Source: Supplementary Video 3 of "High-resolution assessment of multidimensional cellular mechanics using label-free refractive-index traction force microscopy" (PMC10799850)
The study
The authors develop a label-free method that uses 3D refractive-index (RI) tomography to measure a living cell's shape, its dry mass and the forces it exerts on a soft gel, and test it on several cell types.

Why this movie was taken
It tests the method on changes over time in one unlabelled Madin-Darby canine kidney (MDCK) cell on an 11-kPa polyacrylamide gel, with the medium lowered to room temperature (25 °C). The gel contains 200-nm polystyrene beads, whose displacement gives the traction. Top left: XZ side view; bottom left: XY view. Both show RI in grey (1.34 to 1.39; brighter is higher, meaning denser material) with traction arrows. Arrow colour is normal (out-of-plane) traction, Tz, from -180 Pa (blue) to 180 Pa (red). Bottom right: XY map of shear (in-plane) traction, Txy, 0 to 330 Pa (dark to light blue), with the arrows. Tomograms every 40 s; printed clock 0 to 880 s. Scale bar 10 µm; reference arrow 1 kPa.

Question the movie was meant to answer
Do the cell's shape and its shear and normal tractions on the gel change over time under this condition, and if so where and when?

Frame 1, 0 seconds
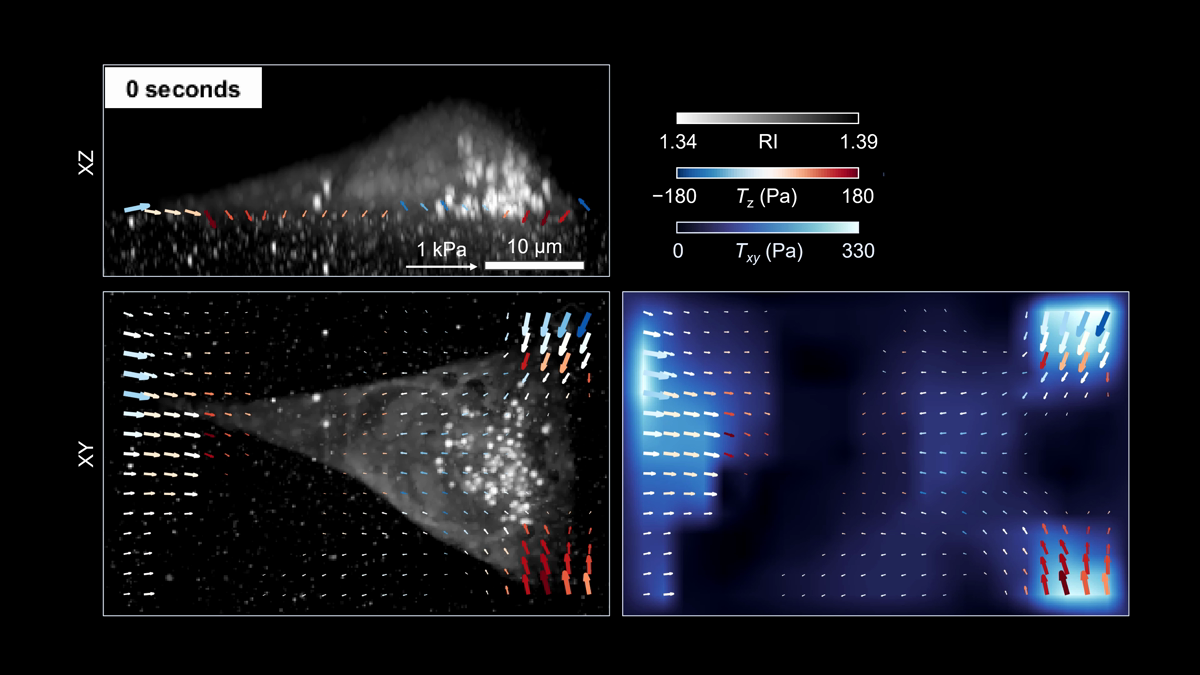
A single MDCK kidney epithelial cell, without neighbours, is gripping a soft gel. In such cells, actomyosin contracts stress fibres anchored to the gel through integrin-based focal adhesions. The gel pulls back equally, so cell shape reflects a balance between contraction and adhesion. Cooling to 25 °C could disturb this balance by slowing myosin, actin turnover and membrane traffic. The experiment asks whether shape and traction then drift.

The cell is now spread and under tension: it tapers to a point at one end, broadens to two corners at the other, and rises about 11 µm over the broad half. It pulls inward at all three vertices, with shear near the top of the scale at each of them and weak beneath the body, as expected if the strongest adhesions sit at the periphery. Shear also extends past the visible tip, perhaps through a very thin protrusion or limited force resolution. In side view, the gel is pulled upward outside the tip and pressed down just inside it, suggesting that contraction levers on the adhesions. The broad corners differ: the upper one is mixed in sign, upward outside and downward inside, and the lower one mainly downward. A faint looped sheet reaches beyond the upper corner, so part of its traction falls under a thin protrusion.

Dense granules, probably lipid droplets or other vesicles, cluster toward the broad end. One frame cannot reveal migration direction.

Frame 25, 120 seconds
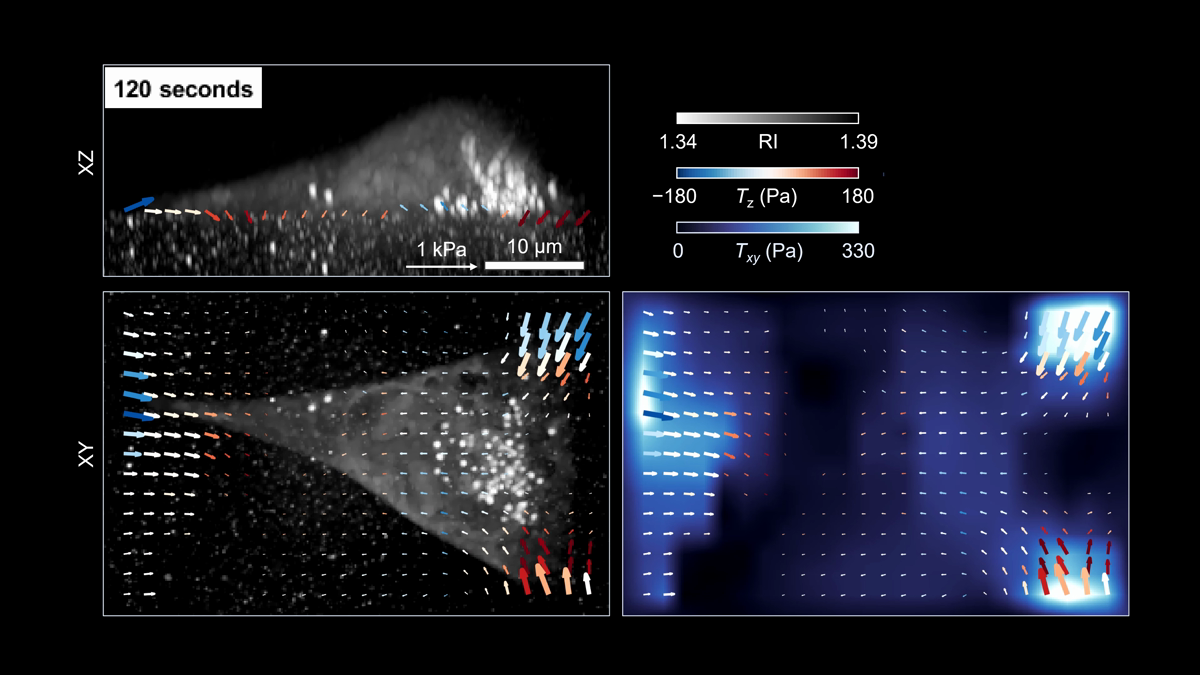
The cell holds its shape while redistributing, and somewhat raising, the load on its adhesions. Its outline and height barely change over two minutes, and the granules only jostle locally, so there is no sign of retraction or net migration.

Traction changes mainly at the vertices. By 40 s the gel just beyond the narrow tip is pulled upward more strongly, and this persists, with in-plane pull still directed toward the body. This supports the levering idea: tension probably now meets the gel at a steeper angle there. Both broad corners strengthen their inward shear, the one with mixed normal forces from 80 s and the other most clearly at 120 s. As the second corner pulls harder in-plane, its downward push weakens at the outer margin while staying strong further in. In side view, the outermost point at the broad end flips from upward to downward by 40 s and stays so.

Weak shear under the body also spreads modestly. Contraction is therefore not collapsing so far and may be rising slightly; myosin tension or adhesion turnover could each explain the shifts, and edge estimates are less certain.

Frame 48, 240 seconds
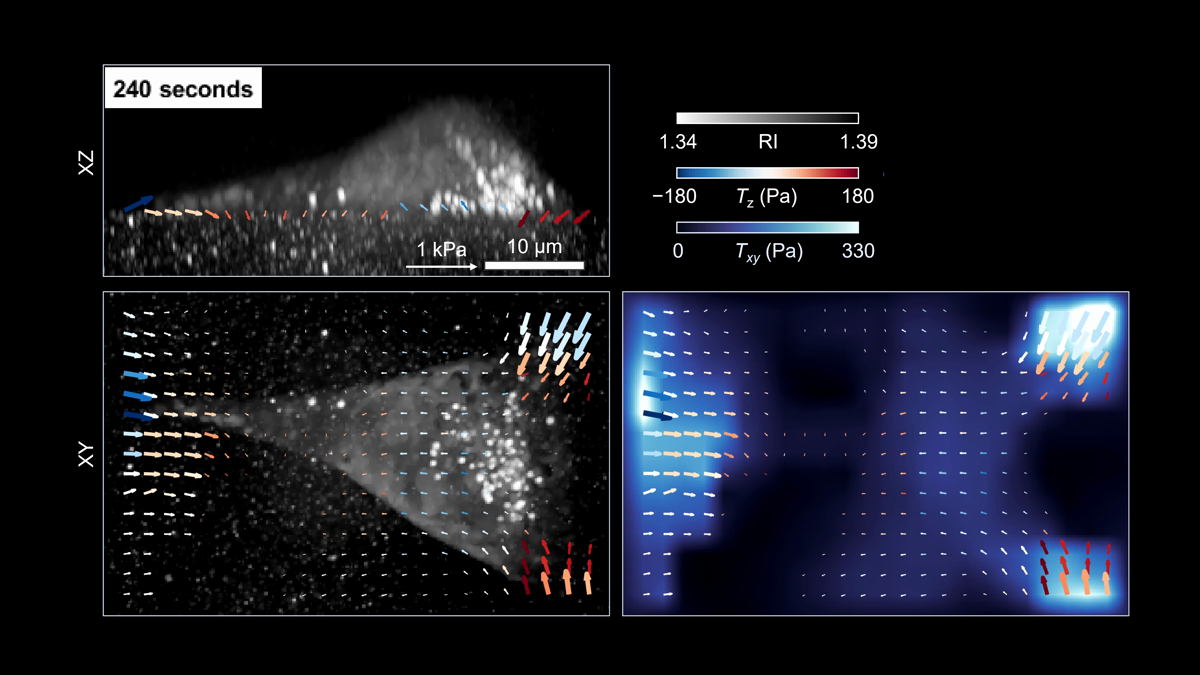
The cell keeps pulling on all three vertices but no longer loads the two broad corners evenly. The downward-pushing corner holds its stronger in-plane traction to 160 s, then loses it by 240 s, mostly on its inner side. Downward push meanwhile returns at its outer margin, so the loss noted earlier there was temporary. The opposite corner keeps shear near the top of the scale while its upward pull fades, so its force becomes flatter; faint, changing sheets beyond it suggest that its thin margin is still ruffling.

The narrow tail keeps its reach but changes inside. Its smooth cytoplasm gives way to a row of dense lumps by 240 s, perhaps beading, small blebs or vesicles. Upward pull at this end stays strong, while the zone just inside turns more consistently downward, extending the levering pattern.

Overall outline and height remain nearly constant, so no anchor has visibly retracted. Local adhesion weakening or slackening of the stress fibres reaching the weaker corner would fit better than general loss of myosin contraction; cooling may contribute, but without a warm control the cause stays open.

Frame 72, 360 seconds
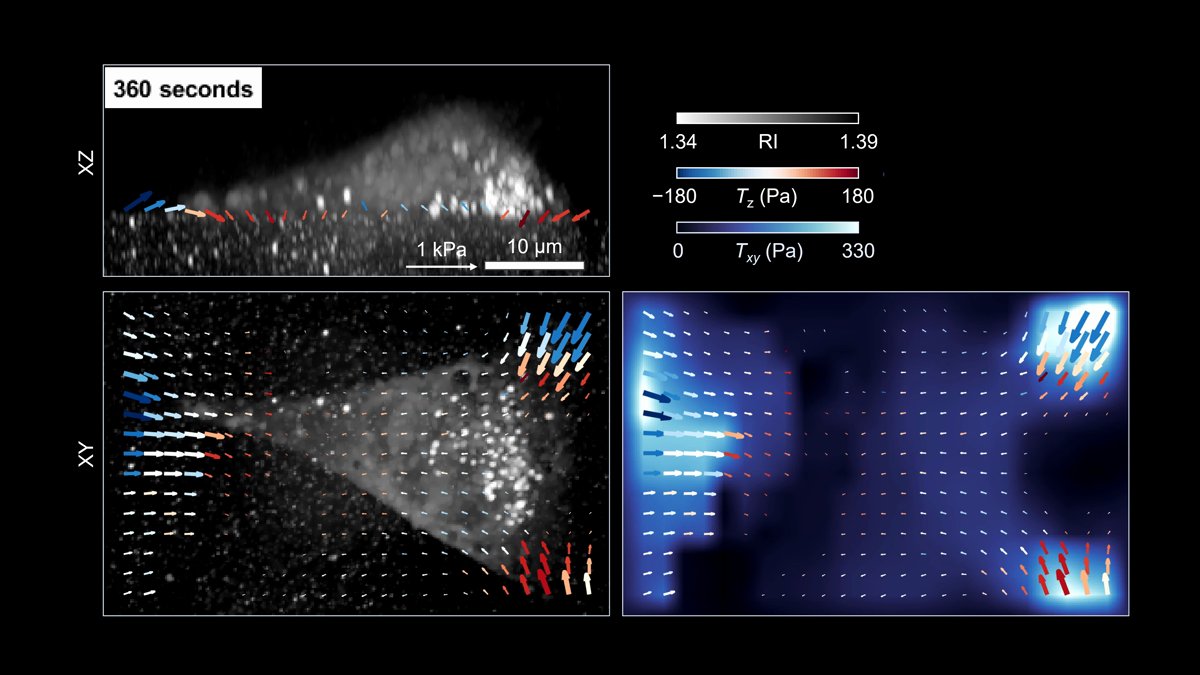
The cell strengthens its levering on its narrow anchor and upper corner, and its tail tip begins to creep inward. From 280 s the thin edge recedes by about 2 µm, slowly enough that the overall outline looks unchanged, while the dense lumps in the tail persist. At this end the upward pull on the gel spreads inward and across more of the tip region by 320 to 360 s. The downward push behind it also reaches further toward the body, and inward shear there climbs from about 170 to nearly 300 Pa. The levering zone is therefore moving in with the edge, perhaps as the outermost adhesions slide or let go and those further back take up tension.

The broad corner with mixed normal forces regains its upward pull from 320 s while shear stays high, so the fading I noted earlier was temporary. At the other corner, in-plane pull recovers as downward push eases at the outer margin, arguing against failure of its adhesions.

Height stays constant. Contraction clearly persists at 25 °C, and its redistribution probably reflects local adhesion or stress-fibre remodelling, although edge forces remain less certain.

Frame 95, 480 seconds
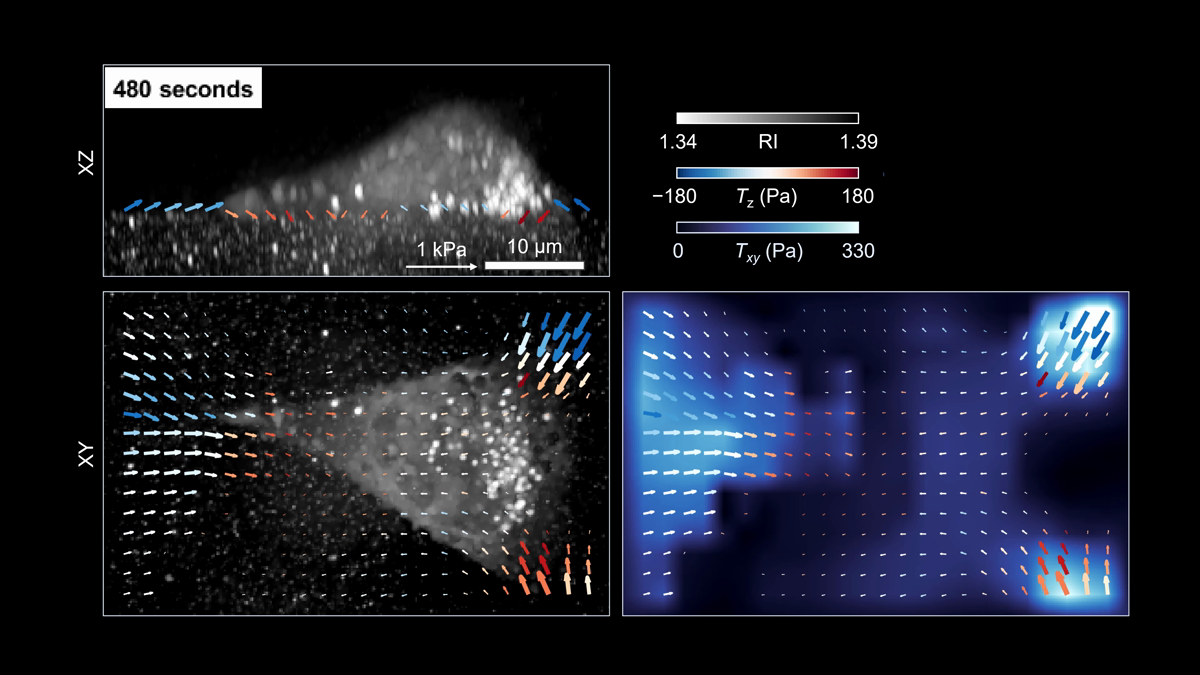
The cell is now clearly drawing in its narrow end, and the load moves inward with it. In side view the thin edge recedes by about 4 µm, accelerating through the interval, and in XY the tip becomes a faint, slender strand. The boundary between upward pull and downward push jumps about 4 µm toward the body by 400 s, ahead of the edge, which catches up with it by 480 s. Gel under the tip itself is thus pulled upward before the tip leaves, as expected if the tip is being peeled off. Peak shear at the outer margin falls while inward shear spreads under the taper, furthest at 480 s. Outer adhesions are probably releasing or sliding while contraction pulls against sites further back. In other cells, a local rise in traction can precede inward sliding and disassembly of an adhesion (PMC11217342).

At the broad end, the outermost gel in side view flips from downward to upward by 400 s and stays so, giving levering at both ends. The mixed corner stays strongly sheared; the downward-pushing corner briefly presses more broadly, then eases. The body keeps its height, so this looks like local tail retraction, not general rounding or migration.

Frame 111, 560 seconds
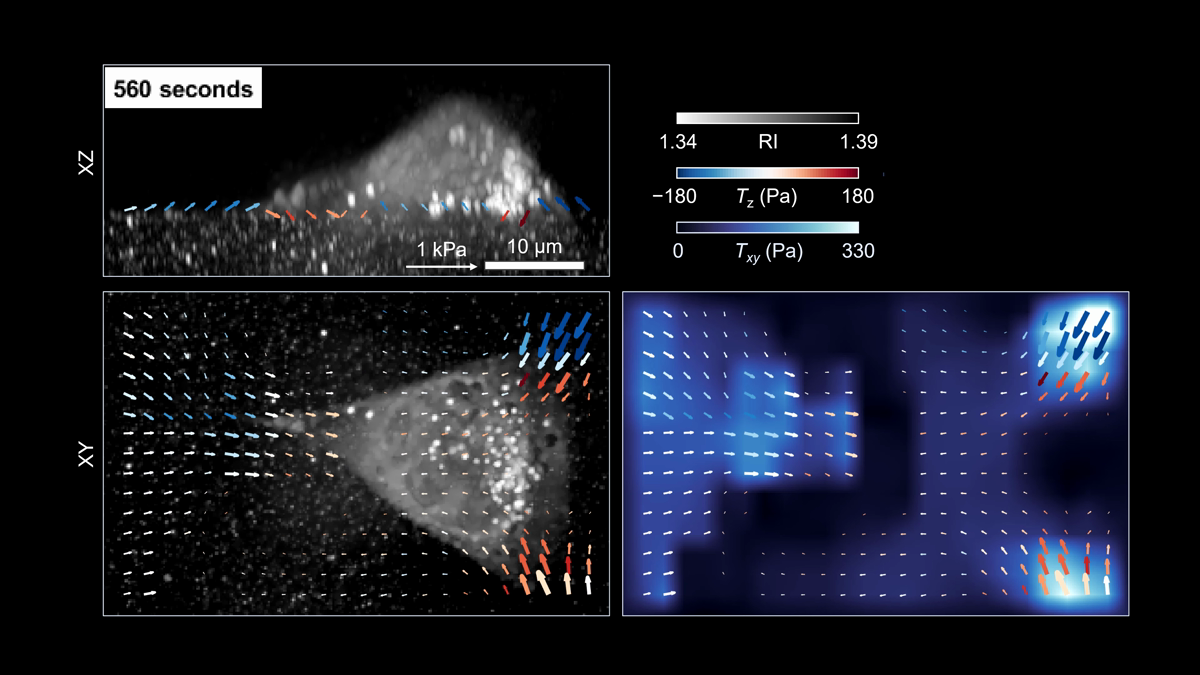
The cell continues to retract its narrow tail at about the pace it had just reached: in side view the thin edge recedes by another 4 µm or so, about 2 µm in each 40 s. The boundary between upward pull and downward push moves inward by a similar distance, so the levering zone travels with the edge. Gel beyond the former tip relaxes as its in-plane pull falls, while peak shear at this end shifts to the new tip and drops from roughly 290 to 210 Pa. This supports adhesions sliding or releasing in turn under persistent contraction. The strip of downward push behind the tip shortens, so this end probably carries less load overall. Residual pull outside the cell could come from unseen retraction fibres or limited force resolution.

The broad corners stay anchored. One pulls upward more strongly at its outer margin; the other regains shear by 560 s. Their in-plane forces point largely toward each other, so stress fibres or cortex spanning the broad end could keep them loaded as the tail yields. Body height hardly changes.

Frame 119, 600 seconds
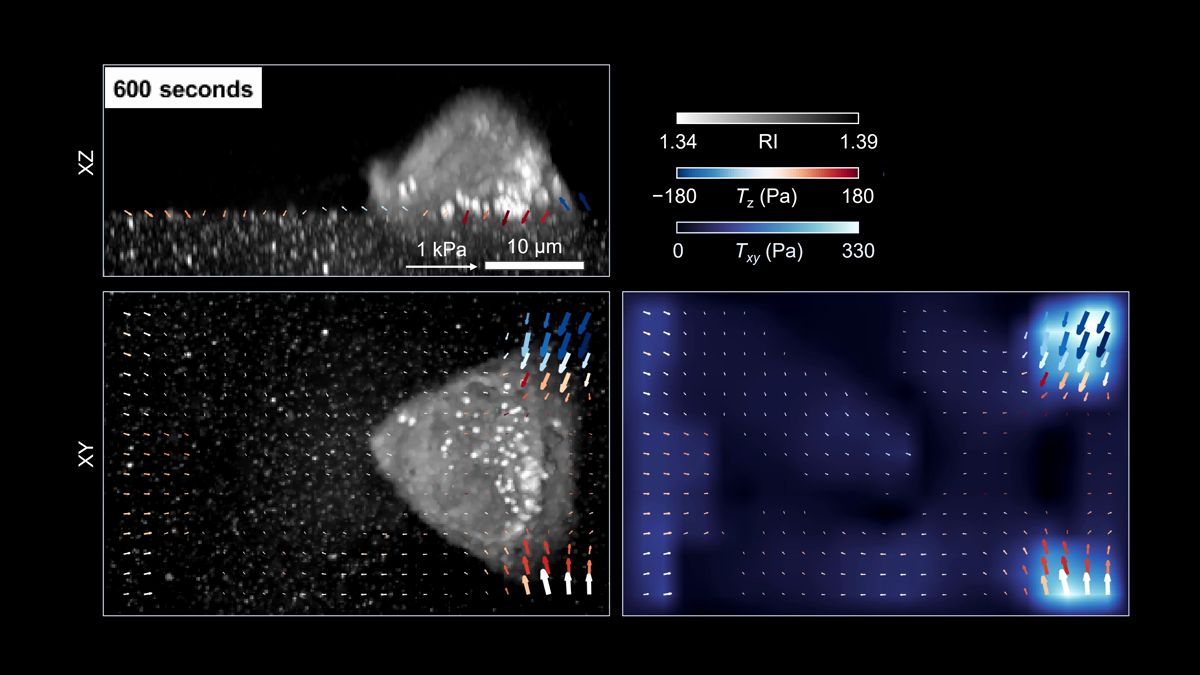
The cell's tail has let go. In 40 s or less, the trailing edge jumps about 10 µm into the body, far faster than in earlier intervals, leaving a blunt, steep rear. Levering collapses with it: the upward pull beyond the tip and the strong shear under the taper give way to weak residual traction, so the gel has largely relaxed. The gradual retraction I described earlier has therefore ended in abrupt failure of the remaining adhesions, probably because fewer of them carried the load until they ruptured and the tail recoiled under stored elastic tension and myosin pull. A 40 s gap cannot resolve the moment of release.

The body becomes rounder and slightly taller as it takes in tail material. Both broad corners stay strongly loaded, and the lower one now pulls more directly toward its partner, as expected once the tail's counterpull is lost. In side view, downward push spreads beneath the broad end, so contraction persists.

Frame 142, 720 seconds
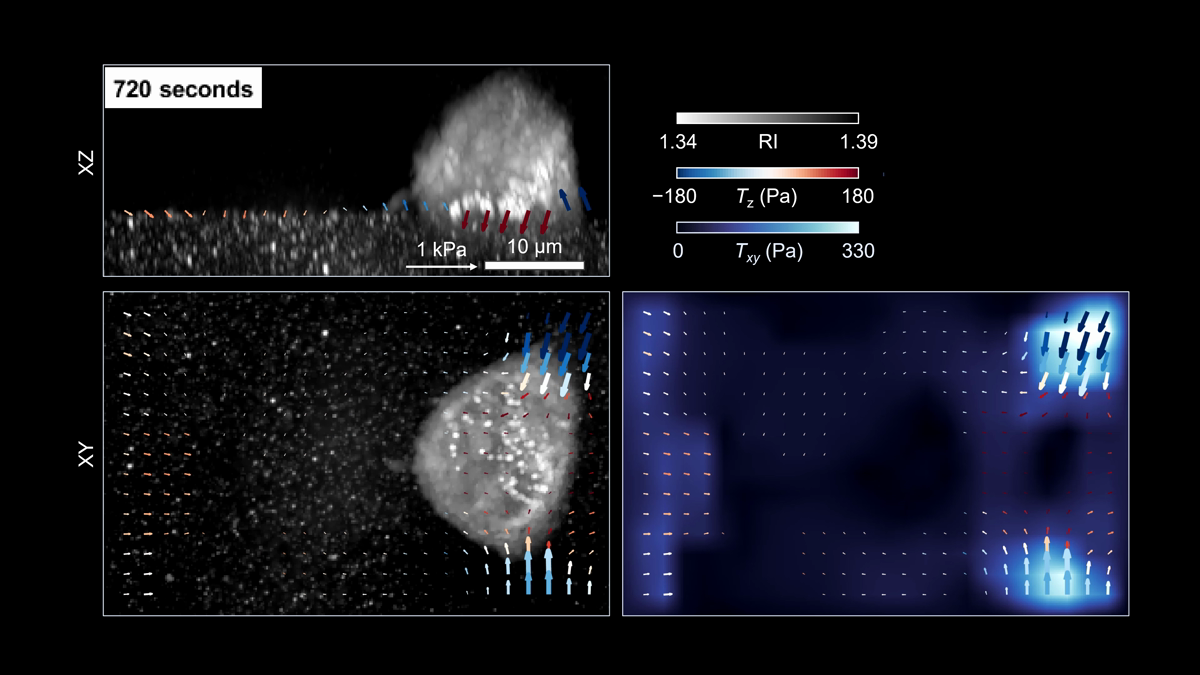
The cell is rounding up, so what I called local tail retraction at 480 s has developed into wider rounding. The rear draws in roughly another 4 to 5 µm, mostly before 640 s, as expected for recoil that slows once its tension is spent. The body grows about 2 µm taller as its footprint shrinks, and a tongue of weak shear left under the former tail fades by 680 s. A weak band, about 65 Pa, remains at the field margin with no visible cell over it; it is probably a method background, so low values there say little about the cell. A small low nub at the rear by 720 s could be a remaining tether or a small bleb.

Traction becomes more like that of a tense droplet: downward push intensifies beneath the body by 640 s, while gel at the contact margins is pulled upward, strongly at the broad end and weakly at the rear. Cortical tension probably pulls up at the contact edge while internal pressure pushes down. The lower corner draws inward, loses outer shear and switches from downward or neutral to upward pull by 720 s, suggesting peeling or remodelling adhesions. The upper corner holds high shear and pulls up more widely.

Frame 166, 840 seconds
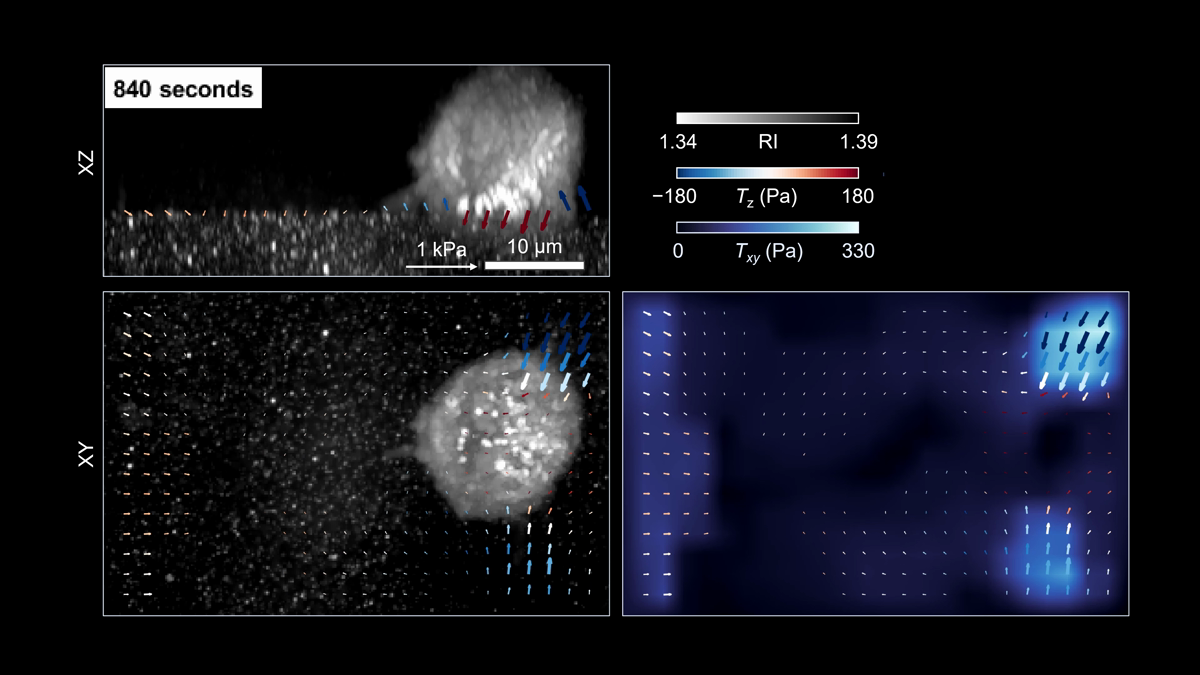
The cell goes on rounding and is now giving up its second anchor. The lower corner recedes nearly 4 µm at a fairly steady pace, and its shear falls stepwise from near the top of the scale to a middling level by 840 s, so its adhesions are probably releasing gradually rather than snapping like the tail. Remaining upward pull lies largely outside the visible edge. By 840 s a faint strand a few micrometres long reaches into this loaded zone, so a retraction fibre probably carries part of the pull, although limited force resolution may also spread it.

The upper corner blunts and its shear eases by 840 s, but it is now clearly the strongest anchor. In side view the body becomes nearly spherical and overhangs its rear contact, while downward push beneath it persists, consistent with cortical tension and internal pressure. Granules pack together and reach higher into the body.

The rear nub becomes a tapered foot by 800 s, its tip fixed at one place on the gel, with upward pull beneath it, favouring an anchored tether over the bleb I considered earlier. Cooling remains only a possible trigger.

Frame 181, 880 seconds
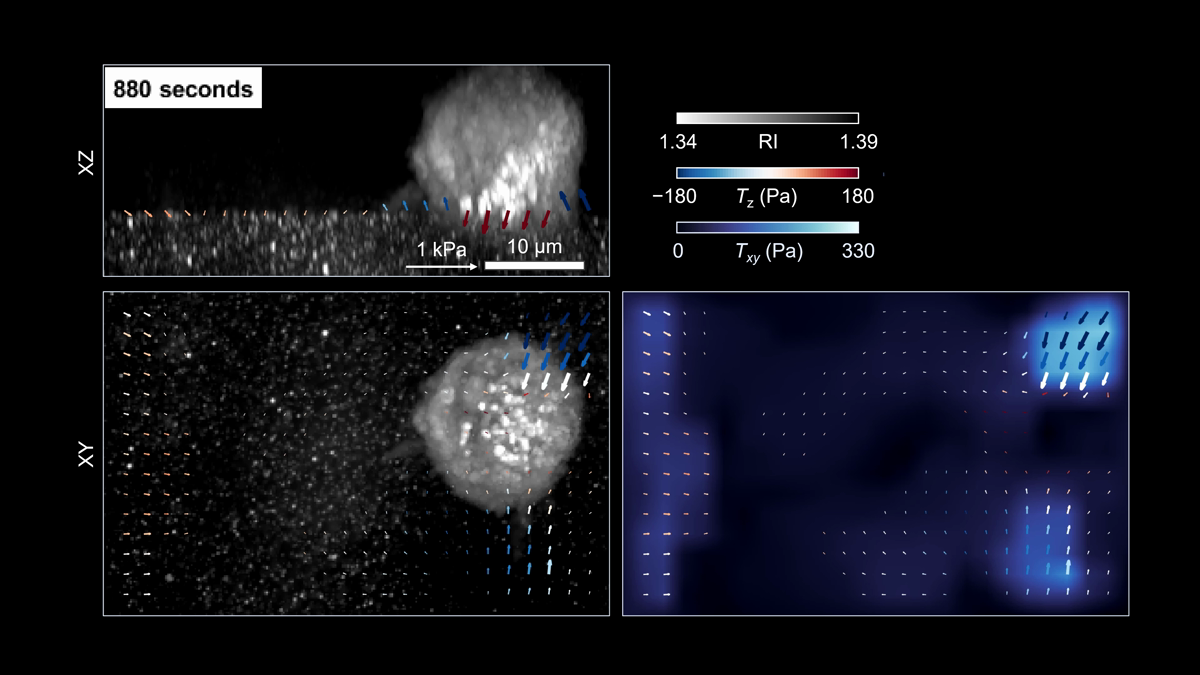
The cell's body is moving toward its strongest remaining anchor as the lower one yields. Its lower edge recedes a little over 1 µm while the opposite edge advances by about as much or slightly more, so the rounded body shifts as a whole. The strand between the lower edge and the loaded gel beyond it becomes longer and clearer, and its far end stays put while the body moves away, supporting a retraction fibre: cell material still links the body to adhesions left behind. Shear there falls further, so that link carries less load. The upper corner also eases but still pulls inward and upward more strongly than any other site, and the unequal release probably lets its tension draw the body that way. The rear tether stays put as the body slides past its base.

Downward push persists beneath the body, so the cell is not yet mechanically relaxed. Over 880 s, then, traction first redistributed under a nearly stable shape, then the tail slid and failed by 600 s, and rounding and asymmetric detachment followed. Cooling may have contributed, but this movie alone cannot show it.

